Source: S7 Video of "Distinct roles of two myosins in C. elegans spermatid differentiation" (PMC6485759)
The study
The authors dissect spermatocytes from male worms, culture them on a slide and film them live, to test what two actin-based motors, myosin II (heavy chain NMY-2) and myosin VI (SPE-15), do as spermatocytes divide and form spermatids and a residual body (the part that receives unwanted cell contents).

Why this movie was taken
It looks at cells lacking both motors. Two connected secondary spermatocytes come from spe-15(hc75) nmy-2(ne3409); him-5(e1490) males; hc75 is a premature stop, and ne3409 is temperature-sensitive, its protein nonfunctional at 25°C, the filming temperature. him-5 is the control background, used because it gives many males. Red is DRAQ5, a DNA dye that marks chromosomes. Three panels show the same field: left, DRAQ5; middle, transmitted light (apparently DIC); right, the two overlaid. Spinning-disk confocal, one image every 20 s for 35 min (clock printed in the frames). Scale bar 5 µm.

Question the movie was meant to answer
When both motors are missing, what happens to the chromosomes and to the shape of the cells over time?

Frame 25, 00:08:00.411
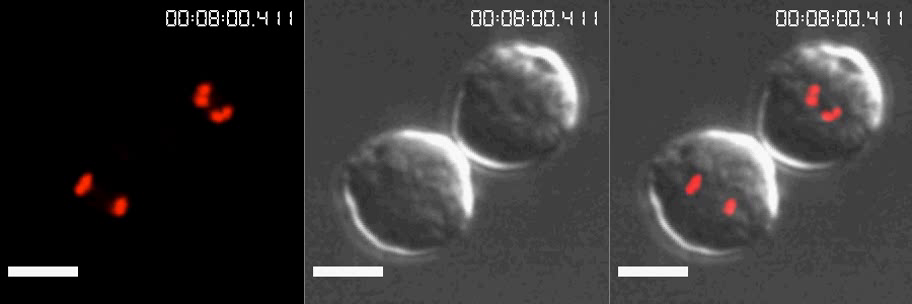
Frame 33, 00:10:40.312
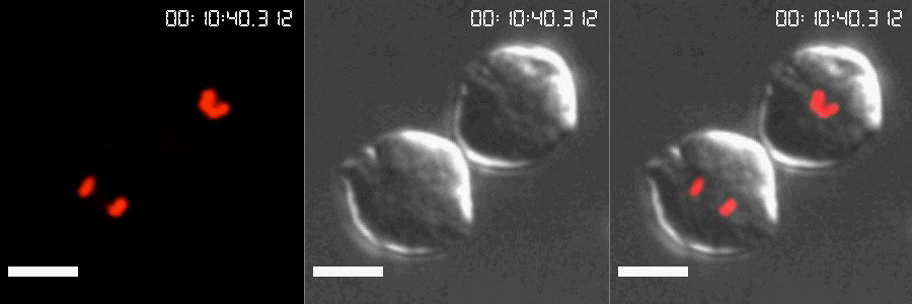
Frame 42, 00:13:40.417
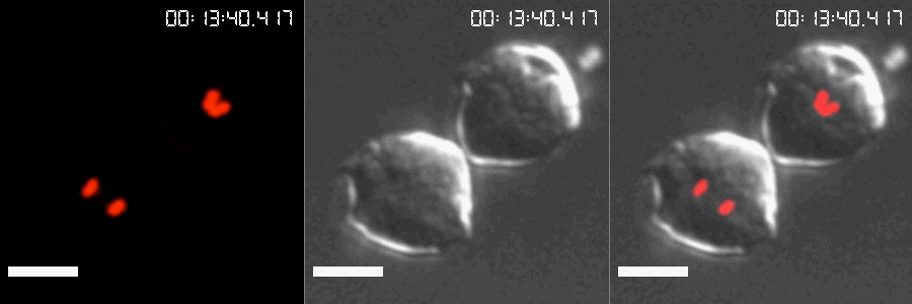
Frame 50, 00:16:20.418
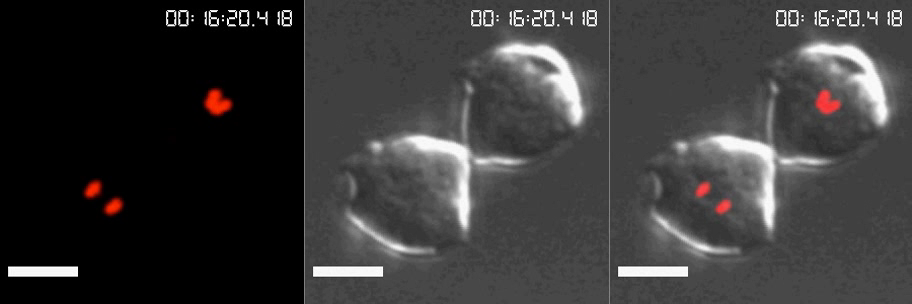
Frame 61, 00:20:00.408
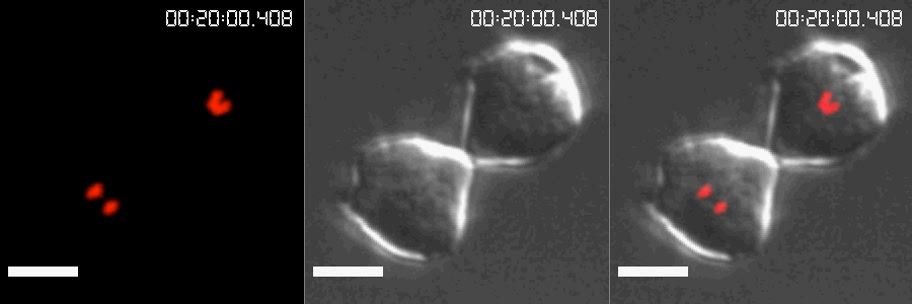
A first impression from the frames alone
Anaphase II reverses, and the return slows towards a plateau rather than stopping or collapsing. Frames: from the earlier measurements, the sets peak near 3.3 µm (05:40), then close through about 2.6 (10:40), 2.3 (13:40), 1.9 (16:20) and 1.6 (20:00) to about 1.4 µm (35:00). The closing is slow, one-way and decelerating, and it ends near the spacing of the sets just before they opened. The line joining them also turns by roughly 25 degrees and keeps turning after the distance has nearly stopped changing. Geometry: pure tilt from 3.3 to 1.4 µm would need about 65 degrees and about 3 µm of depth difference, which should blur one set in a single optical section. Both stay similarly sharp. This argument fails if the images are z-projections. Knowledge: in normal males the sets keep parting to about 8 µm [PMC7101234]. Inference: a spindle that lost its elongating force may be relaxing elastically against viscous cytoplasm. The combined reversal and turning is not explained by the background, which predicts failed furrowing but not loss of separation.

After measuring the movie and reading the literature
Separated chromosomes drift back together without two myosins
In the two filmed worm sperm-forming cells that lack two actin-based motors, the chromosomes start to separate, stop at less than half the usual distance and then come back together, touching in one of the cells, for a reason the movie cannot show.

First, what is missing: nothing marks the spindle poles or microtubules, there is no 3D track, and there is no DRAQ5-stained control division. The cause is therefore untested. 

What is seen is solid, in 2 of 2 cells of one movie. Normally, worm secondary spermatocytes part their chromosome sets to about 8 µm and hold a plateau (PMC7101234). Here, with NMY-2 and SPE-15 both lacking, the lower cell peaks at 3.3 µm at 5.7 min and returns to 1.4 µm by 35 min, with 0.02 µm late-frame noise. The return is fastest at about 8-15 min, not simply decelerating. The joining line turns about 25° while the cell-to-cell axis turns about 3°. The first reader missed the upper cell: it peaks at 2.6 µm and its sets touch by about 9 min. So one cell plateaus and one collapses.

Tilt is unlikely. The Methods describe a manually focused middle section; sets leaving focus in S11 fade strongly, while here both stay matched and sharp, and the upper sets meet without loss of total signal. Clipping and bleaching leave a small possibility of symmetric tilt.

The best reading is that the spindle pulls chromosomes to its poles but does not elongate, then shrinks. With published control values, this would separate sets by 4.2 - 0.8 = 3.4 µm, near the peak in one of the two cells. Against it, the upper cell falls short, and both open more slowly than controls over the first minute (1.5 and 1.0 versus 2.16 µm/min), so the earlier phase may be impaired too. In nmy-2 alone, 0 of 2 cells reverse while trackable, one reaching 9.5 µm. spe-15 panels show wide separation before late retraction, but at 20°C. Loss of both motors is thus a plausible, unproven cause. Elastic recoil was not tested; the threefold difference in time constants and the sigmoidal curve do not favour one simple relaxation.

The main rival is damage by dye and laser. S2B shows similar cell deformation without DRAQ5, but no chromosomes.

Fig 2E prints the 6 and 17 min frames, so the return is visible in the paper; text and legend say only that chromosomes were segregated, with a pattern in 66.7% of 6. Backward anaphase movement is known in crane-fly spermatocytes under Calyculin A, and spindle collapse in yeast (abstract). I rate this a new case of a known kind, worth one marked, dye-controlled experiment.

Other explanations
1. Light or dye damage, DRAQ5 plus laser every 20 s (about 25%). For: no DRAQ5-stained control division; 50 nM DRAQ5 in the medium; opening is slower than controls in both cells. Against: similar pointed deformation in SiR-actin-stained double mutants (S2B, 100% of 10), though that panel shows no chromosomes; SiR-dyed him-5 cells divide on schedule, but that is another dye.

2. Passive recentring because no furrow or bud partitions the cytoplasm (about 15%; may combine with the best). For: the cell stays undivided, and spe-15 mutants with unsealed spermatids later retract. Against: projected area shows no trend (about 80-90 µm², halo-inclusive mask). Weak test; the order of shape change and closing was not measured.

3. Tilt out of plane (about 10%). For: the angle drifts, plates turn unequally. Against: Methods give z-series only for 3D reconstruction, while time-lapse was manually focused on the middle section, though S7 is not named; in S11 sets leaving focus lose most brightness (peak about 200 to 25-45), while S7 sets stay matched and sharp, and the upper sets meet with total signal about constant (partly clipped). A symmetric tilt plus bleaching in the lower cell is not fully excluded.

4. Elastic tethers between chromosome arms: a possible mechanism for the return, not counted separately. Crane-fly precedent only; no marker here.

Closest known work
Nearest: PMC6485759 (opened), the source. Same cells; the return is visible in Fig 2E but unstated; spe-15 spermatids retract late, after budding. What is left as new is the measured, early return in both cells and its turning. 
PMC7101234 (opened passages): C. elegans male meiosis II anaphase A and B; sets reach 8.0 µm and plateau; no myosin loss or reversal in the passages read. 
PMC1847834 (opened passages): crane-fly spermatocytes in Calyculin A, chromosomes move back toward the equator after reaching the poles, not blocked by BDM or latrunculin B; same kind of motion, different cause, and it arises without removing myosin. 
PMC8218814 (opened passages): that motion stops when tethers or arms are cut. 
PMC9018073 (not opened; abstract opening): anaphase B spindle collapse in fission yeast linked to midzone microtubules. 
PMC1853238 (searched inside, nothing on return found; abstract): Plk1 inhibition blocks anaphase B but not A.

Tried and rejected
Whole-pair rotation in the image plane as the source of the turn: rejected, cell axis moves only 3°. Bleaching or threshold shrinkage as the cause: rejected, since centroids move and the upper cell closed while its signal was about constant. A single exponential from the peak: residual SD 0.09 µm versus 0.019 µm noise, a poor description. DIC segmentation includes halo, and clips a passing particle and the upper edge; used only to show no large trend; a first attempt failed. My earlier claim that anaphase starts at normal speed was withdrawn: over the first minute it is below the published rate in both cells. Unlabelled movies S1, S6, S12, S13 cannot test the return. Two literature searches for nuclei rejoining after blocked cytokinesis gave nothing relevant, which is weak evidence of absence.

